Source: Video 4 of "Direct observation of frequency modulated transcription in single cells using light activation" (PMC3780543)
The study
The authors put a steroid-responsive reporter gene into the genome of human U2-OS cells, together with a chimeric ecdysone receptor that switches it on when bound by the steroid ponasterone A. They follow RNA made from this gene in single cells at different steroid doses.

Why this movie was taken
It is part of the live-cell measurements at the highest dose, 50 µM ponasterone A; the text says such recordings were made about 24 h after adding the steroid, so the clock does not start at addition. Single greyscale panel: MS2 coat protein fused to YFP, made constitutively and sent to the nucleus by a localization signal. It binds the MS2 stem loops in the reporter RNA, so a site of active transcription should appear as a bright spot in the nucleus; single reporter mRNAs may appear as faint dots in the cytoplasm. Wide-field imaging, each frame a maximum projection of 18 planes 0.5 µm apart; one frame every 15 min, 0 to 870 min on the printed clock, 37°C. Scale bar 4 µm.

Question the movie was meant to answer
How does transcription of the reporter gene behave over time in individual cells under constant steroid?

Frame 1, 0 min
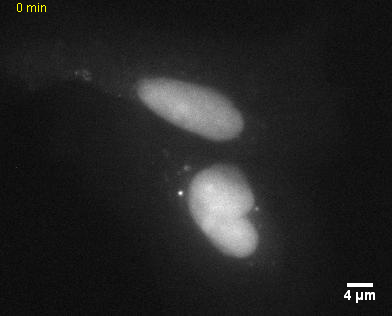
Two U2-OS cells carry the integrated reporter gene and the chimeric ecdysone receptor, and they have been in saturating or near-saturating ponasterone A for probably about a day. Steroid-bound receptor should drive the promoter; as polymerases move along the gene, each nascent RNA exposes MS2 stem loops that bind several coat protein-YFP molecules, so a gene carrying many transcripts at once should stand out as one bright spot. When the transcripts are finished and released, that spot should fade. The experiment asks whether constant steroid keeps the gene steadily on or whether each cell switches between active and silent periods.

At this moment neither gene shows obvious activity. The localization signal has concentrated free coat protein in both nuclei, one a smooth oval and the other deeply notched, and its diffuse glow has only mild unevenness, with no distinct spot; weak transcription could hide beneath it. The compact bright particle beside the notched nucleus lies outside it, so it is unlikely to be the transcribing locus. It looks too bright for a single mRNA compared with the fainter cytoplasmic dots, and may be clustered coat protein or RNA, or a vesicle. Despite the high dose and long exposure, then, both cells appear silent or nearly so.

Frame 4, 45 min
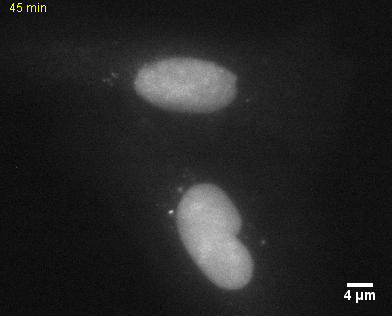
The gene in the oval nucleus may have fired briefly. At 30 min a small, compact spot stands just above the diffuse coat protein inside this nucleus, and by 45 min it is no longer distinct. If it is the reporter locus, a few polymerases probably carried nascent, stem-loop-bearing RNA there and then finished and released it, with too few new starts to keep the site visible. A single sighting cannot exclude a slow-moving single RNA or a small coat protein cluster, so this is only a candidate burst. The notched nucleus shows no distinct spot and still looks silent, although both cells share the same steroid.

The bright particle stays just outside the notched nucleus as that nucleus shifts, which supports a perinuclear body rather than the gene. The cells are still motile: their nuclei move apart, and the oval one turns and broadens.

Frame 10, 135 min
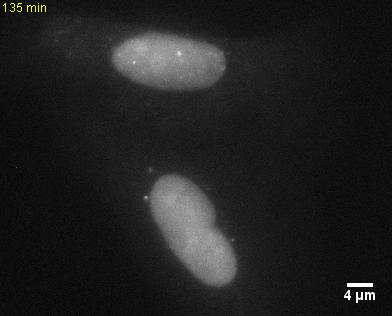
The gene in the oval nucleus is probably switching on and off under constant steroid. A compact spot appears near the middle of this nucleus at 60 min, is no longer distinct from 75 to 105 min, then returns among several fainter dots at 120 min and is clearly brighter at 135 min. Its similar place along the nucleus each time favours one locus firing repeatedly, with the latest burst loading more stem-loop-bearing nascent RNA than before. The 15 min sampling could miss shorter pulses.

The fainter nuclear dots are probably released transcripts. Speckles and haze in the cytoplasm beyond one end of this nucleus also become more evident by 120–135 min, consistent with mRNA export. The second, smaller spot at 135 min lies about 7 µm away, too far for a sister chromatid copy, so it may be another gene copy, an RNA or a coat protein cluster.

The notched nucleus still shows no spot, so steroid alone does not set when each cell fires.

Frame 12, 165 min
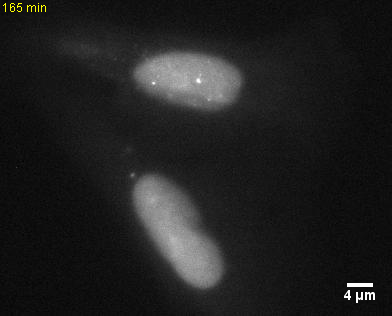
The main locus in the oval nucleus is now in a sustained active period. Its spot, present since 120 min, persists at 150 min and is brightest at 165 min. In other human cells a polymerase usually crosses a gene and releases its RNA within minutes to tens of minutes, so a site lit for 45 min probably needs repeated initiation, with new nascent RNAs replacing those released. The brightening suggests starts now outpace release.

The second spot also persists and is stronger than at 135 min. It stays about 7 µm from the first while the nucleus moves and tilts, as expected for a chromatin-anchored site. That makes a freely diffusing RNA unlikely and a second active gene copy more plausible, though a trapped coat protein cluster remains possible.

Fainter dots beside the main site and near the nuclear edge are probably released transcripts. The notched nucleus remains without a distinct spot, so the two cells still differ under the same steroid.

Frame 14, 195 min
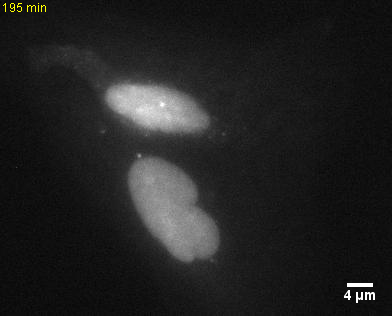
The main locus in the oval nucleus is still transcribing, but less strongly. Its spot is smaller and weaker at 180 and 195 min than at 165 min, so release of finished RNA probably now outpaces new starts. Yet after 75 min of visible activity the site has not emptied, so some initiation probably continues. The second spot is only a faint remnant at 180 min and is not distinct at 195 min. If it is another gene copy, it went quiet while the first stayed on; a dispersing RNA or coat protein cluster would also fit.

Dots now lie in the cytoplasm just beyond the opposite end of this nucleus, consistent with exported mRNAs from the burst. The nucleus is narrowing as the cell moves and its cytoplasm draws into a curved process. A thicker nucleus probably raises the diffuse coat protein glow in wide-field, which could hide weak sites.

The notched nucleus deforms further but remains silent.

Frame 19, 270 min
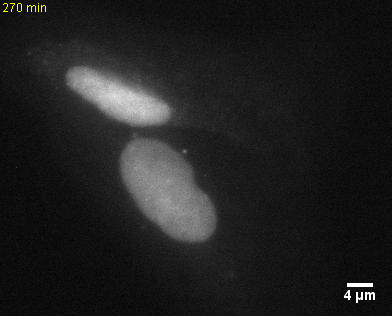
The main locus in the oval nucleus has ended its burst. Its spot, still clear at 195 min, is no longer distinct at 210 min and does not return by 270 min. Initiation has probably stopped or become rare, and the last nascent RNAs were finished and released within about one sampling interval. The visible active period lasted at least 75 min, followed by at least an hour of apparent silence in unchanged steroid, so constant hormone does not hold the gene on. Further narrowing of this nucleus may concentrate the coat protein glow and mask weak transcription, but a site as strong as at 165 min should still stand out.

A few faint dots remain in this cell's cytoplasm, probably mRNAs from the burst that outlast it. The cell keeps migrating and leaves a thin process behind its nucleus.

The notched nucleus smooths but still shows no site. From 240 to 270 min a bright particle shifts along its edge; if this is the earlier one, that body is mobile, not fixed to the nucleus.

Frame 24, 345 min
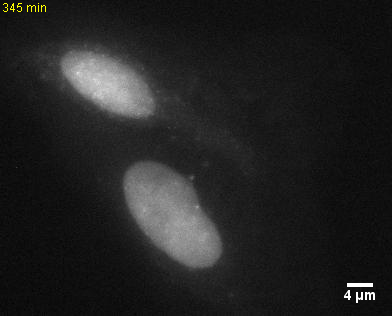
The gene in the notched nucleus has probably fired for the first time in the recording. A sharp spot appears inside this nucleus at 315 min, then only a weak remnant stays at nearly the same relative position at 330 and 345 min. That fits a fixed locus loading a few nascent RNAs and releasing most within about 15 min, although a trapped RNA or coat protein cluster remains possible. This cell is therefore responsive to steroid; its earlier silence was probably a long off period. Another compact spot sits at the lip of the indentation at 285 min and again, brighter than the remnant, at 345 min. It holds its place on the nucleus, so it could be a second, peripheral gene copy, or a body lodged in the notch.

The main locus in the oval nucleus has resumed weaker activity after its silence. A spot returns to its old relative position at 300 and 315 min, similar in strength both times and less than half as strong as at 165 min. By 330 min it is no longer distinct and several small dots are scattered through the nucleus, the brightest toward the end where the second spot lay; one remains near there at 345 min. They may be released transcripts, or the second site firing while the first is dark. Speckles around this nucleus suggest export, but its broadening may also unmask dots by thinning the overlying glow.

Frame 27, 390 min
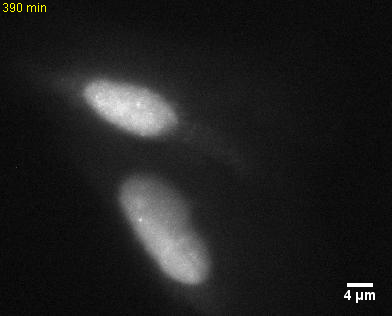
The gene in the notched nucleus has probably fired again. Its weak remnant from 345 min fades and no distinct site remains by 375 min, then a sharp, much stronger spot appears at 390 min, close to the same relative position along the nuclear margin. That recurrence strengthens the case for a fixed reporter locus. Nascent RNA has probably accumulated there within one sampling interval, after at least one quiet frame in constant steroid.

The oval nucleus is still weakly and irregularly active. A spot stands out near its middle at 360 min, is hard to separate from scattered dots at 375 min, and one is clear again at 390 min. A fainter dot lies about 6 to 7 µm away, near the end of the nucleus, resembling the earlier pair; this tentatively revives the idea of a second gene copy.

Cytoplasmic speckles and the perinuclear particle fade by 390 min, but possible defocus means this need not be mRNA decay.

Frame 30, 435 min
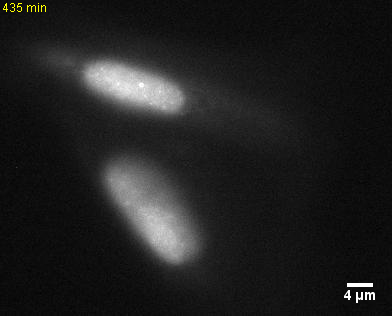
The main locus in the oval nucleus has started a second strong burst. Its spot from 390 min is not distinct at 405 min, then appears at 420 min far above the coat protein glow, so many nascent RNAs probably accumulated there within about 15 min. It is weaker, at roughly half strength, but still prominent at 435 min, while more small dots surround it, as expected if finished transcripts are being released as initiation continues. This burst comes about four hours after the 165 min peak, in the same steroid.

A weaker spot again lies about 6 to 7 µm away, near the nuclear end, at 420 min; at 435 min it cannot be told from the scattered dots. Its repeated spacing strengthens the case for a second gene copy, firing less strongly than the first.

The gene in the notched nucleus is winding down but has not clearly shut off. Its site is still distinct though weaker at 405 min, and a faint remnant seems to stay at the same relative position at 420 and 435 min even though this nucleus has blurred. Some nascent RNA may therefore still be there, with new starts now slower than release; defocus prevents judging how much.

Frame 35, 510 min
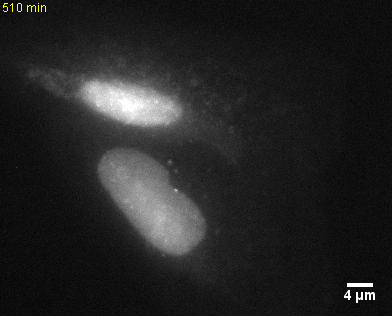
The main locus in the oval nucleus has probably ended its second strong burst. Its spot, still prominent at 435 min, is no longer distinct at 450 min, as if most nascent RNAs were released within one sampling interval with few new starts. Several small dots at 465 min could be released transcripts or brief weak activity at the gene copies. No clear site follows through 510 min, though the nucleus brightens as it narrows and could mask weak firing.

Speckles reappear in this cell's cytoplasm from 450 min and are widespread by 495–510 min, consistent with mRNAs exported after the burst. Some of this gain is refocusing: particles beside the notched nucleus return at the same time, so their earlier fading was probably defocus, not decay.

The notched nucleus, now sharp, shows no site at 450 min, so its gene had probably shut off by then. At 480 min a small spot stands within about 1 µm of the place that lit at 315 and 390 min, and it is lost among faint dots by 495 min. The locus has probably made another brief, weak burst. A brighter spot sits at the lip of the indentation at 495 and 510 min, at the same place on the nucleus as at 285 and 345 min. Its fixed place allows a second gene copy, but particles cluster around the indentation, so a body lodged there is at least as likely.

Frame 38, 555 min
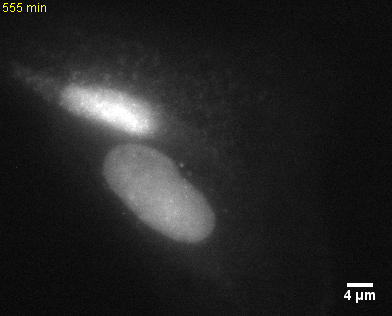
The gene in the notched nucleus has probably fired another short burst. A compact spot stands out at 540 min just inside the margin opposite the indentation, where at most a faint dot was visible at 525 min, and it is gone by 555 min. It lies within about 1 to 1.5 µm of where the spots stood at 315, 390 and 480 min, measured relative to the nucleus, so the same locus has probably fired each time. Nascent RNAs then accumulated and were mostly released within about 30 min. The fine dots scattered through this nucleus at 555 min could be those transcripts dispersing, though they barely exceed the background texture.

The spot at the indentation remains unresolved. By 525 min it has weakened to small dots along the nuclear edge and it is faint at 540 min, when the neighbouring particles also drop out, to return partly at 555 min. That shared fading suggests perinuclear bodies moving through focus, yet the spot has kept one place on the nucleus, as a peripheral locus would.

The oval nucleus shows no distinct site, so its main locus is probably still off or only weakly active, but its intense coat protein glow limits that reading. Cytoplasmic speckles persist around it, consistent with mRNAs outlasting the earlier burst.

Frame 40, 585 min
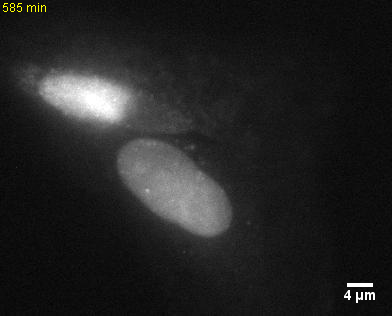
The gene in the notched nucleus has probably switched on again. A compact spot absent at 555 min appears at 570 min just inside the margin opposite the indentation, and it is still distinct, perhaps slightly stronger, at 585 min. Nascent RNA at the site has therefore been sustained or replenished across two samples, unlike the brief 540 min flash. The return to the same side of the nucleus after a dark frame favours a fixed reporter locus over a wandering RNA. The 540 min flash and this spot may belong to one active period with a short pause, in which initiation dipped and finished RNAs left before new polymerases started. A trapped coat protein cluster moving through focus remains possible.

The oval nucleus shows small dots toward its outer end at 570 min, but none persists clearly at 585 min. They could be stray transcripts or weak firing; its bright free coat protein still limits any claim of silence. The two cells remain uncoordinated under the same steroid.

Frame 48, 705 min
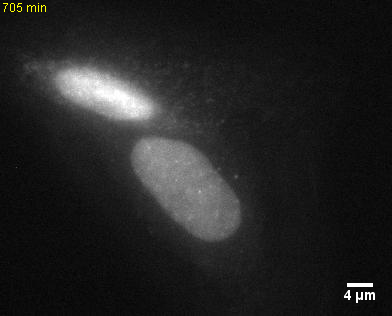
The gene in the notched nucleus has probably shut off and then fired again. Its 585 min spot is no longer distinct at 600 min, as if most nascent RNA left within one interval. Only a faint dot shows near the same margin at 630 min and no clear site at 645 min, before a compact spot returns there at 690 min. Recurrence on that side again favours a fixed locus.

At 705 min the clear spot lies deeper, about 6 µm from the 690 min position, though the nucleus has barely turned. That is too large a jump for a chromatin-anchored gene, so the marginal site has probably emptied. The new spot may be another gene copy, a released transcript or a coat protein cluster; nearby fainter dots fit transcripts dispersing.

The oval nucleus resolves its blunt, indented end into a smooth taper as the cell migrates, but shows no distinct site. Its main locus is probably off or weak, masked by concentrated coat protein. Cytoplasmic speckles persist, vary with focus, and probably include earlier mRNAs.

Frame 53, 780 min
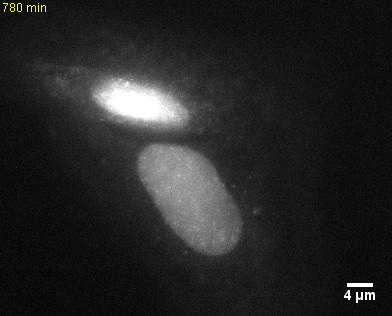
The gene in the notched nucleus has probably entered a quiet or weak period. The deeper spot seen at 705 min is gone by 720 min, which fits a transcript that diffused away, or a small site that emptied, better than a sustained burst. A small dot at 765 min lies at the same place on the nucleus as the 690 min site, so the locus has probably fired weakly, with few nascent RNAs; it is no longer distinct at 780 min. Dots scattered around this nucleus at 780 min could include exported mRNAs, but particles here have repeatedly moved through focus.

The oval nucleus shifts about 5 µm, mostly after 750 min, while speckled cytoplasm trails behind it. Its coat protein glow saturates first in the half nearer the neighbouring cell, then across about a third of the nucleus, with much of the rest close to saturation. That would be expected if it shortens and thickens. Transcription there cannot be judged. A small cluster of dots at its margin at 780 min may be weak firing, RNAs at the nuclear edge or coat protein clusters.

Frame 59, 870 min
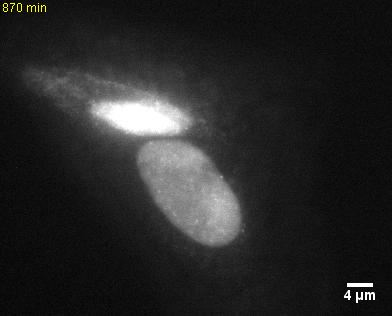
The gene in the notched cell, whose nucleus is now a smooth oval, stays mostly quiet to the end of the recording: no distinct spot returns to the place that lit at 690 and 765 min. A dot at 795 min lies elsewhere and does not persist. Another sits on the margin opposite the old indentation at 840 and 855 min, about 5 µm from the locus, and is gone at 870 min. These are probably stray transcripts or particles at the nuclear edge. A dot at the nuclear edge at 855 and 870 min keeps its place, and this is where the spot at the old indentation recurred earlier. It could be a weakly active peripheral gene copy, an RNA at the envelope or a lodged perinuclear particle. From 825 min the coat protein glow becomes patchy, with brighter ends and a dimmer middle, probably because nuclear thickness varies and light spills over from the neighbouring nucleus.

The other nucleus moves 2 to 3 µm closer to its neighbour and stays partly saturated, so whether its gene is active is unknown. Fine speckles around it at 840–855 min fit surviving mRNAs, but their reduction at 870 min could be focus.

Overall, constant steroid has not held either gene steadily on: probable bursts, from one frame to over an hour, were separated by variable silences and were mostly out of step between cells.

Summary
Steroid-bound receptor drives the reporter gene. Polymerases carry nascent RNAs whose stem loops gather coat protein-YFP, so an active locus shows as a nuclear spot until its transcripts are released. Both cells began without a clear site. In the oval nucleus, brief spots at 30 and 60 min lay at one place on the nucleus, where a burst followed from 120 to 195 min, strongest at 165 min. The site was lost by 210 min; weaker activity returned there at 300–315, 360 and 390 min, and a second strong burst came at 420–435 min. Cytoplasmic speckles after the bursts fit exported mRNA. No clear site followed, but intense free coat protein increasingly hid the locus.

The notched nucleus stayed dark until a sharp spot at 315 min. Spots then recurred at 390–405 min (perhaps lingering faintly to 435), weakly at 480, then at 540, 570–585, 690 and weakly at 765 min. All lay within about 1.5 µm of one place near the nuclear margin, with dark frames between, which strongly favours one fixed locus. Both cells migrated, and the notched nucleus became a smooth oval.

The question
Under constant steroid, the reporter appears to be transcribed in irregular bursts, not continuously. Probable active periods lasted from one frame to at least 75 min, separated by silences from one frame to several hours. The cells were mostly out of step: at 195 min only the oval nucleus shows a clear site and at 585 min only the notched one does, though the other is then partly masked. Both were active at 315 and 390 min, and two cells cannot prove independence. The movie answers partly. The 120–210 min frames show switching on and off most clearly. Another recording at the same dose shows a site lit almost throughout, so cells differ widely. Two cells, 15 min sampling, defocus and late saturation prevent reliable burst timing, and one dose cannot show what steroid changes. Spot identity is inferred.

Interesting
1. A second, weaker spot lay 6–7 µm from the main site during both strong bursts in the oval nucleus, and dots near that end showed at 330–345 min while the main site was dark. In the notched nucleus a spot recurred at the lip of the indentation, about 8 µm from the main locus, from 285 min to the end. Either could be another gene copy; a different U2-OS reporter line made by transfection carried three insertion sites [PMC4210818]. Confidence is low to moderate, lower at the indentation, where perinuclear particles gather. DNA FISH after live imaging would count copies.

2. Coat protein brightness changed oppositely in the two nuclei. To 270 min the oval nucleus narrowed and brightened while its summed signal barely changed, as expected if the same protein sits in a smaller, thicker nucleus. The notched one spread by about 40% in area and dimmed by about a fifth over the recording. From about 390 min the oval nucleus also gained summed signal, at least 30% by 795 min despite clipping, so it may have accumulated coat protein as well. Maximum projection and out-of-focus light leave the cause uncertain. Calibrated, unsaturated 3D imaging with a nuclear volume marker would separate these.

3. The deeply notched nucleus became smooth over hours, and its first clear spot came only after smoothing had begun. Migration forces or lamina remodelling could reshape it. The change is clear; a link to transcription is only speculation from one cell. Lamin imaging, actomyosin inhibition and burst records from many cells would test both ideas.

